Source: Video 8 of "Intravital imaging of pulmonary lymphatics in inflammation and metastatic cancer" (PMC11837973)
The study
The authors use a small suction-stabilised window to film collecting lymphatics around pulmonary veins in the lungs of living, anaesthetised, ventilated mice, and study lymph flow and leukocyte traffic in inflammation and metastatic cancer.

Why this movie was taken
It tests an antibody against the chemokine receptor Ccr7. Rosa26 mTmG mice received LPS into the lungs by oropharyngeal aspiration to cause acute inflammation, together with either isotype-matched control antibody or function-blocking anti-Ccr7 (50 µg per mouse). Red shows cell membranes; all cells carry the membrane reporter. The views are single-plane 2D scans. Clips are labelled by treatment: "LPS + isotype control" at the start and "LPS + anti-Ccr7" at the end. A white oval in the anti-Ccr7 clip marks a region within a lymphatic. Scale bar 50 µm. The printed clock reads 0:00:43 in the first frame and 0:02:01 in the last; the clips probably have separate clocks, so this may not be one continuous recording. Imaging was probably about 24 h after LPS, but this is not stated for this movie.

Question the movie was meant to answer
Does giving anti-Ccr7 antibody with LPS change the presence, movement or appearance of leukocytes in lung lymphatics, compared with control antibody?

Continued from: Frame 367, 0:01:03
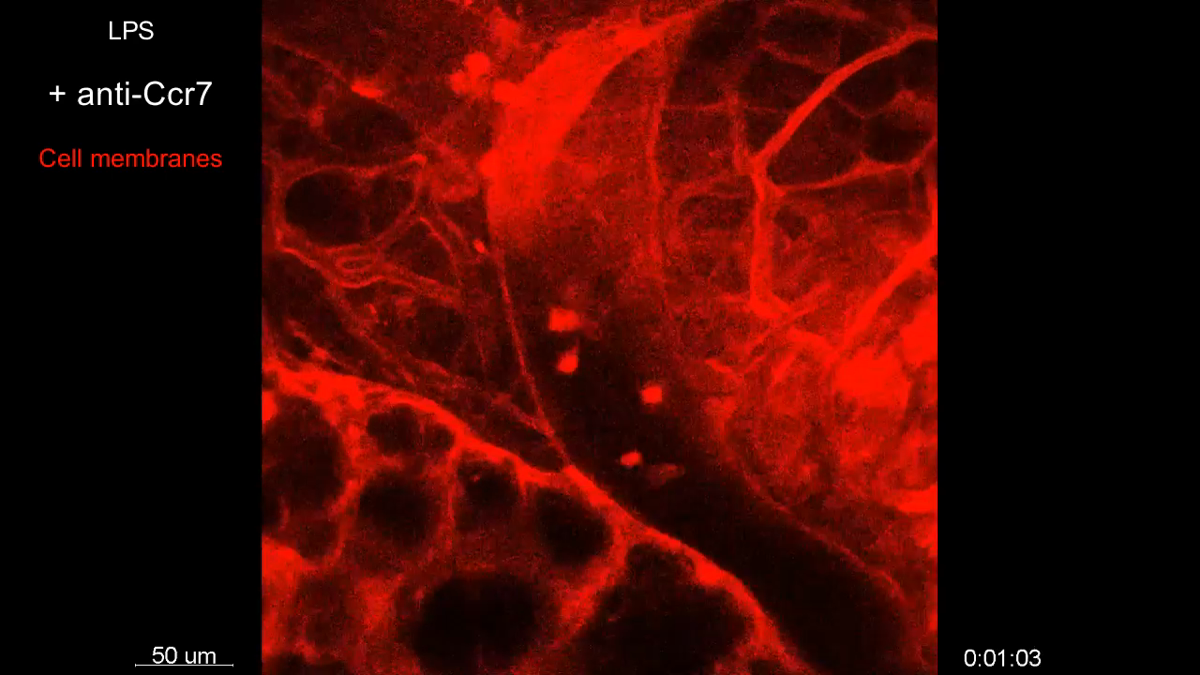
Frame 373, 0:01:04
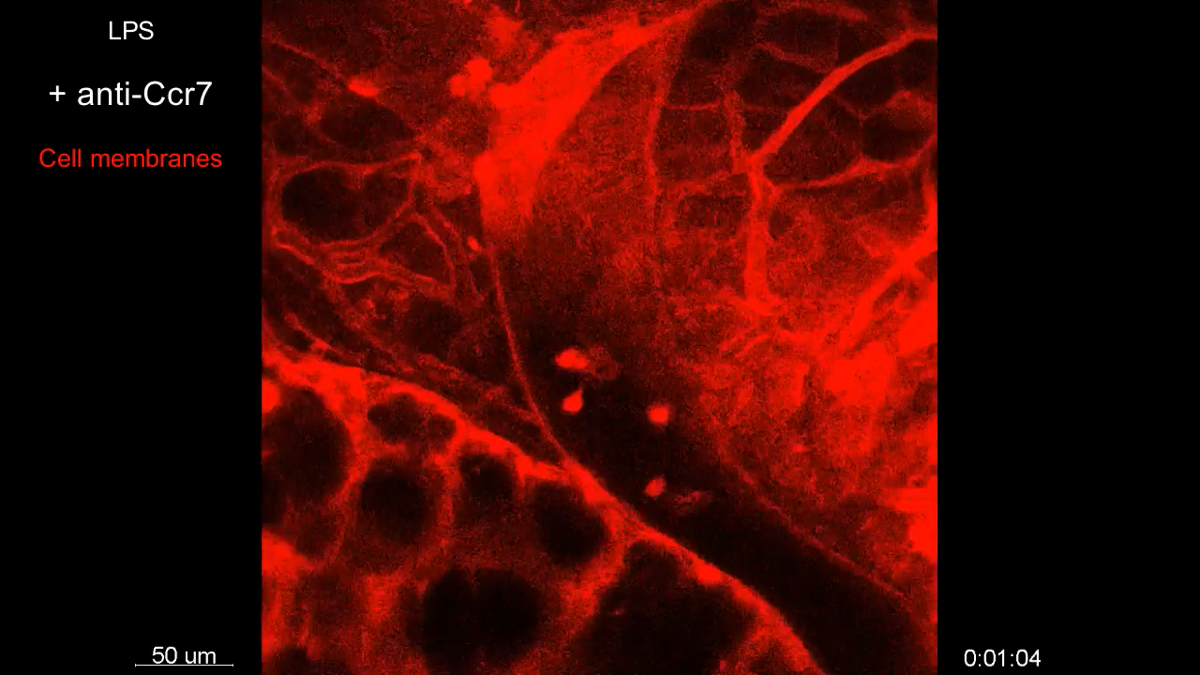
Lymph in this anti-Ccr7 vessel is still carrying leukocytes downstream, now in a gentler advance. Over about a second, four bright cells and a faint profile move the same way by roughly 10–20 µm, while the walls and alveoli shift only a few micrometres. That rules out both tissue motion and crawling as the main cause. No cell is seen retreating, but this lung is imaged only about once per breath, so the contrast with the control's visible back-and-forth may come from sampling.

Cells upstream follow the steep wall, whereas those past the bend turn along the new axis, as expected for passive transport. The cell nearer the far wall gains only about 11 µm, against 18–20 µm for the others. It probably rides in slower lymph at another depth, so position in this single plane does not fully predict speed.

The leading pair keeps its spacing of about 18 µm and the two rear bright cells keep about 21 µm. Shared flow explains this without adhesion, since visible gaps remain. A faint smear beside one rear cell could be another cell or a fragment grazed by the plane. Ccr7 blockade has not stopped luminal transit.

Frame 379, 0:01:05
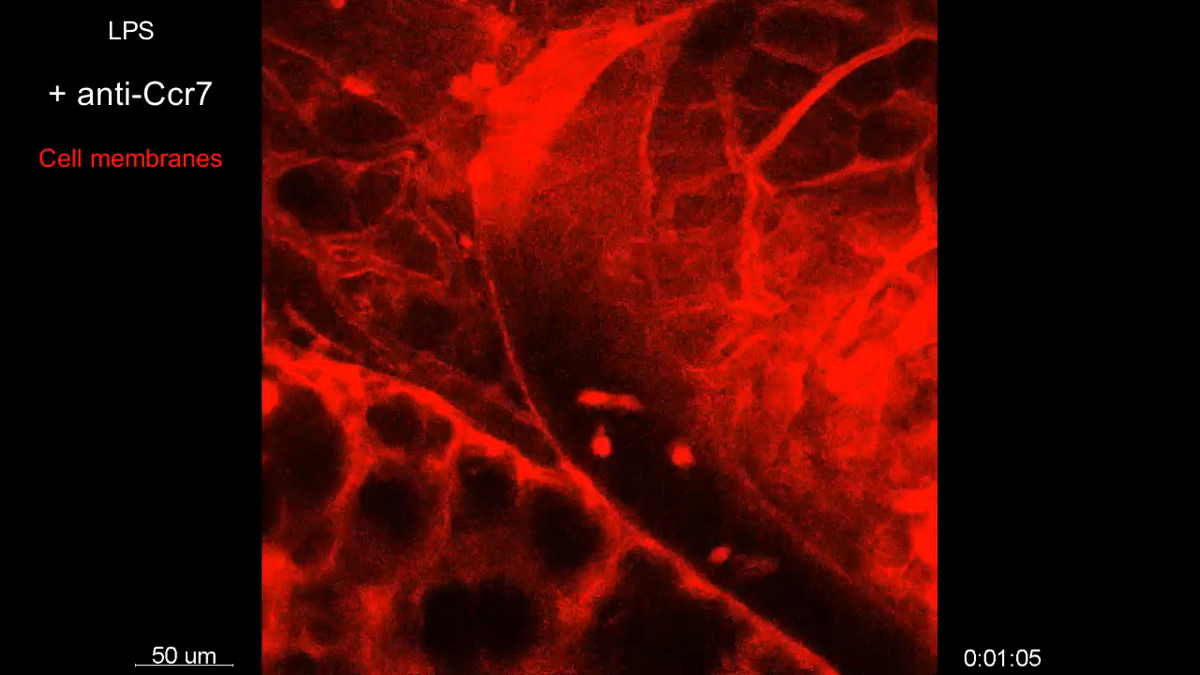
Lymph speeds up again in this anti-Ccr7 vessel, and the pulse stretches the file of leukocytes rather than moving it as a block. Over about a second, the leading pair advances roughly 48 µm but the three bright cells behind only about 23–27 µm, widening the gap from the front cell to the nearest bright cell behind it from roughly 36 to 54 µm. The walls shift only a few micrometres, so flow carries the cells.

The leaders move faster from the start, and the rear cells then pick up speed. Lymph probably accelerates as the lumen narrows past the bend, although depth and frame scan timing could contribute.

The cell nearer the far wall now almost matches its rear neighbours, weakening my idea that it rides in persistently slower lymph. The smear brightens into the front half of an elongated profile about 30 µm long, so it is probably a second leukocyte entering the plane, touching or overlapping the first. The leading pair still keeps its 18 µm spacing. Net luminal transit therefore continues under Ccr7 blockade, whatever the cells do within each breath.

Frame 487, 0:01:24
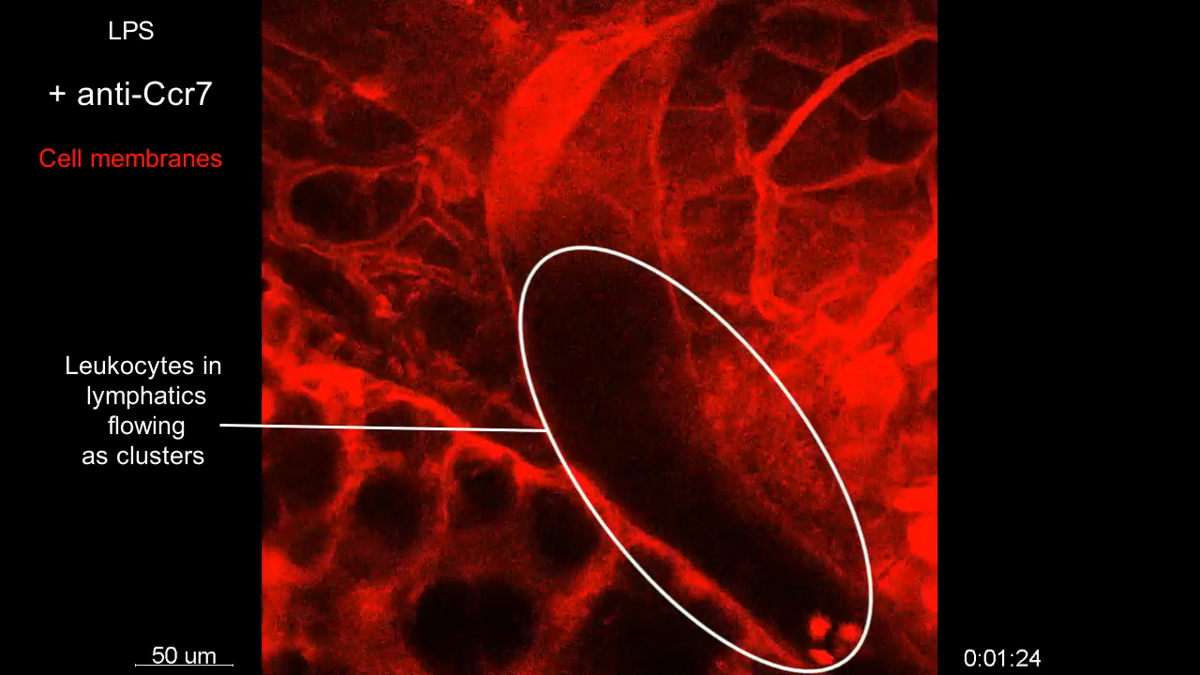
Leukocytes in this anti-Ccr7 vessel now travel as a compact group, after the earlier file left view at about 0:01:14. At 0:01:16 lymph brings in four or five cells so close that several touch or overlap, with one or two single cells ahead and another cell about 40 µm behind. The authors label such leukocytes as flowing in clusters, unlike the mostly single cells of the control.

The group covers roughly 200 µm in about eight seconds and does not disperse: its cells stay about 11–20 µm apart, and the trailing cell closes in to join them. The three roughly 10 µm cells now leaving are that late arrival and two of the original group, while a dimmer member has faded, probably by leaving the plane. Such persistence fits loose adhesion, or entry together into shared flow. The late cell's arrival shows that flow can also bunch cells in transit, perhaps as the lumen narrows. Gaps open and close between members, which argues against rigid attachment.

The upstream lumen is nearly empty, so supply comes in bursts. Ccr7 blockade may change how cells enter or interact, but this clip cannot show how, and clustering could reflect the vessel sampled.

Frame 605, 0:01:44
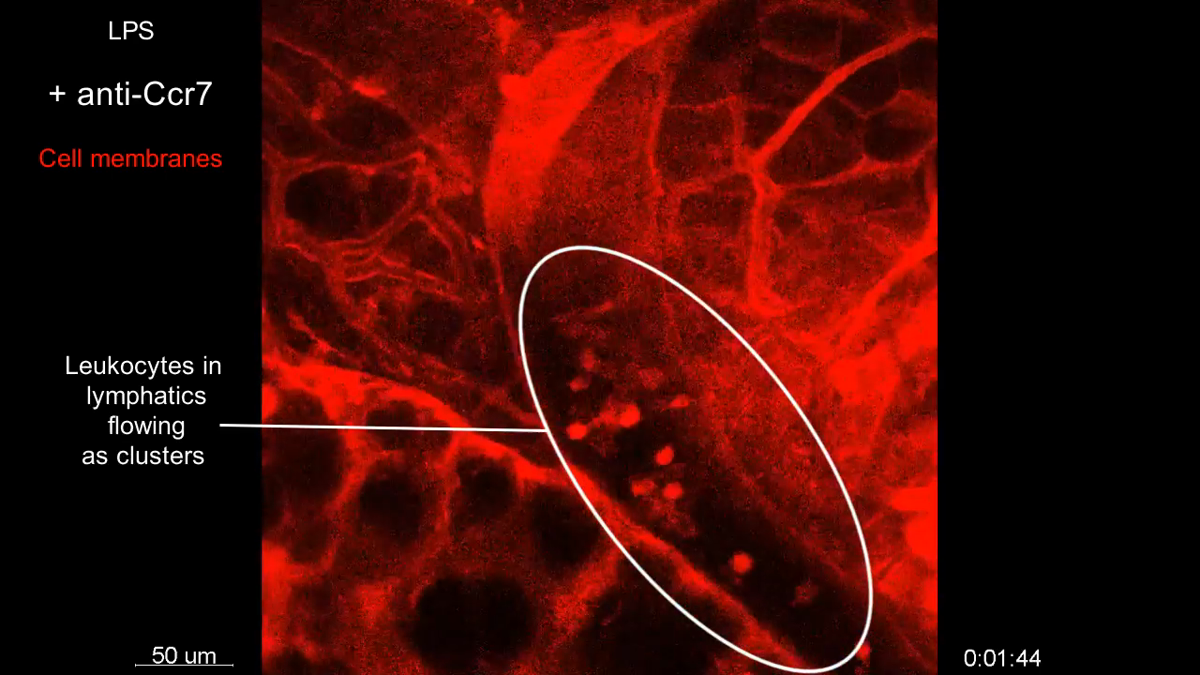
Lymph has now brought a much larger burst of leukocytes into this anti-Ccr7 vessel, about ten or more loosely grouped cells. The lumen lay nearly empty from about 0:01:26 to 0:01:37, and a few separate cells came first, so the supply really is intermittent. Cells emerge alongside the large bright mass, which stays put, so the lumen probably continues past it.

A trio advances roughly 110 µm in about three seconds and broadly keeps its formation. The group behind it catches up, closing the gap from about 90 to 40 µm, while a single cell ahead draws slightly away. Uneven, pulsed flow can therefore bunch cells already in transit, though scan timing may exaggerate this.

In alternate images some cells stretch to about 30 µm or flatten into streaks, and a few may be caught twice in one scan; in the next image they are compact again. That fits cells swept to and fro by breathing while each image is drawn, not crawling, so the flow is probably less one-way within a breath than it looks between images. Two rear cells seem linked, so some adhesion is possible, but most keep gaps. Whether Ccr7 blockade promotes clustering remains open.

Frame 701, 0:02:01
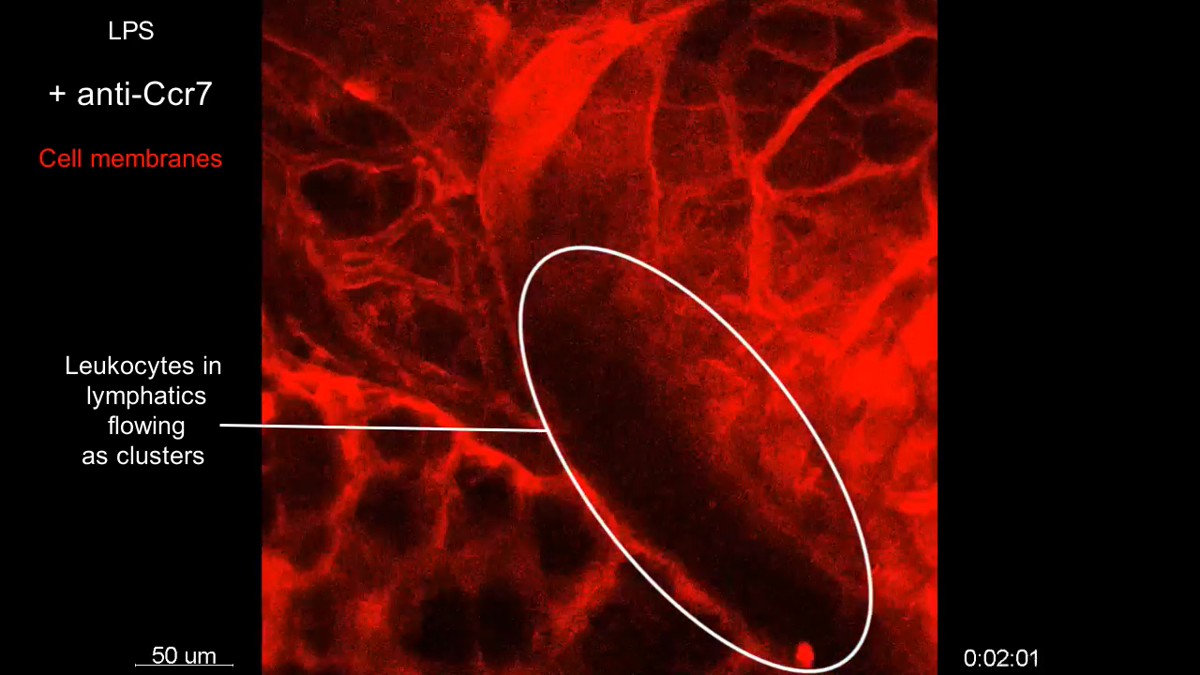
Lymph has flushed the large burst of leukocytes out of this anti-Ccr7 segment, and only a trickle follows. A compact group of about four cells, 10–20 µm apart, crosses at 0:01:48–0:01:52, so close groups still occur after the burst. One loose pair, a bright and a fainter cell, comes next from 0:01:54, and its bright member is now alone at the downstream end.

Breathing swings this pair back and forth as it advances. At about 0:01:58 four profiles appear in one image, but they repeat the same bright-and-faint arrangement and only two cells lie there just before and after. The pair was therefore probably caught twice in one scan, first drawn back about 40 µm and then surging forward. Further setbacks of about 20 µm follow, yet the bright cell still gains roughly 120 µm in three seconds. Transport is again passive and pulsed, and the vessel is not free of backflow, much as in the control.

The pair's spacing grows from about 23 to 55 µm, which argues against firm adhesion between these two.

Ccr7 blockade therefore leaves luminal transit intact here. The authors' contrast is clusters versus mostly single cells, but intermittent supply and different vessels mean these clips alone cannot establish blockade as the cause.

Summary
Lung collecting lymphatics return fluid and leukocytes toward lymph nodes, and here moving lymph carries the cells passively, in pulses that accompany breath-like movement of the alveoli. In the isotype-control vessel (0:00:43–0:01:06), a few separate cells surge and fall back roughly every 0.6 s upstream of a probable bicuspid valve, with net gains of about 5–25 µm per cycle. The first bright cell enters the leaflet gap, is drawn back and then passes at 0:00:49. Others pass at about 0:00:51, 0:00:57, 0:00:59 and 0:01:04, so cells are exported singly through leaflets that stay apart in this plane. The upstream lumen is nearly empty by the end.

The anti-Ccr7 vessel (0:01:00–0:02:01, separate clip) is wider and shows no clear valve. A loose file passes at 0:01:03–0:01:13, a compact group of four or five at 0:01:16–0:01:24, ten or more cells at 0:01:44, a group of about four at 0:01:50 and a loose pair by 0:02:01, with a nearly empty lumen between. Cells are probably leukocytes, but the membrane reporter cannot identify their type.

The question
The movie answers it partly. Leukocytes are present and moving in both vessels, so anti-Ccr7 did not abolish luminal transit. Their grouping differs: mostly separate cells in the control, but repeated close groups after anti-Ccr7 (0:01:16–0:01:24, 0:01:44, 0:01:50), matching the authors' labels. One group stayed together for about eight seconds and 200 µm. Its spacing still shifted, and the last pair drifted apart, so the cells are not rigidly bound. Brief elongation probably reflects scan distortion, so I see no reliable change in cell shape. Forward flow looks smoother after anti-Ccr7 mainly because images come about every 0.5 s, close to one breath, instead of every 0.2 s; the pair at 0:01:58 clearly swings back. In the authors' knockout movie, Ccr7-deficient lymphatics are labelled as having no visible leukocytes, so this antibody gave a milder result. With one vessel per treatment, one plane and intermittent supply, the movie cannot show that blockade caused clustering or changed cell entry; that needs counts across mice.

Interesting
First, the control leaflets stay apart while cells move backward (0:00:44–0:00:48), and a cell can leave the gap upstream before finally crossing. Brief reversals may be too gentle to close the valve, or inflammation may impair it. I am fairly sure of the visible gap, less sure of the cause. Volumetric imaging with tracer flow, with and without LPS, would test this.

Second, lymph surges accompany alveolar movement, so ventilation shapes the pulses, but it need not be the only driver. The slow rhythm of about 7 s in the anti-Ccr7 kymograph is probably breathing sampled about once per image. In the authors' other LPS movies, higher tidal volume is labelled as speeding leukocytes, yet flow with the ventilator off is labelled as not dependent on ventilation. Faster imaging of tracer beads during a brief pause would separate ventilation from lymph formation and intrinsic contraction.

Third, leukocytes arrive in bursts after anti-Ccr7. In inflamed mouse ear skin, dendritic cells and T cells arrest or cluster in lymphatic capillaries, and are carried passively only in the larger collecting vessels (PMC6440485); neutrophils in inflamed cremaster muscle enter lymphatics in a Ccr7-dependent way and crawl inside them (PMC5347029). Blockade might hold cells together upstream until lymph releases them as groups. This is speculative. Imaging initial lymphatics with labelled T cells, dendritic cells and neutrophils, plus adhesion blockade, would test it.

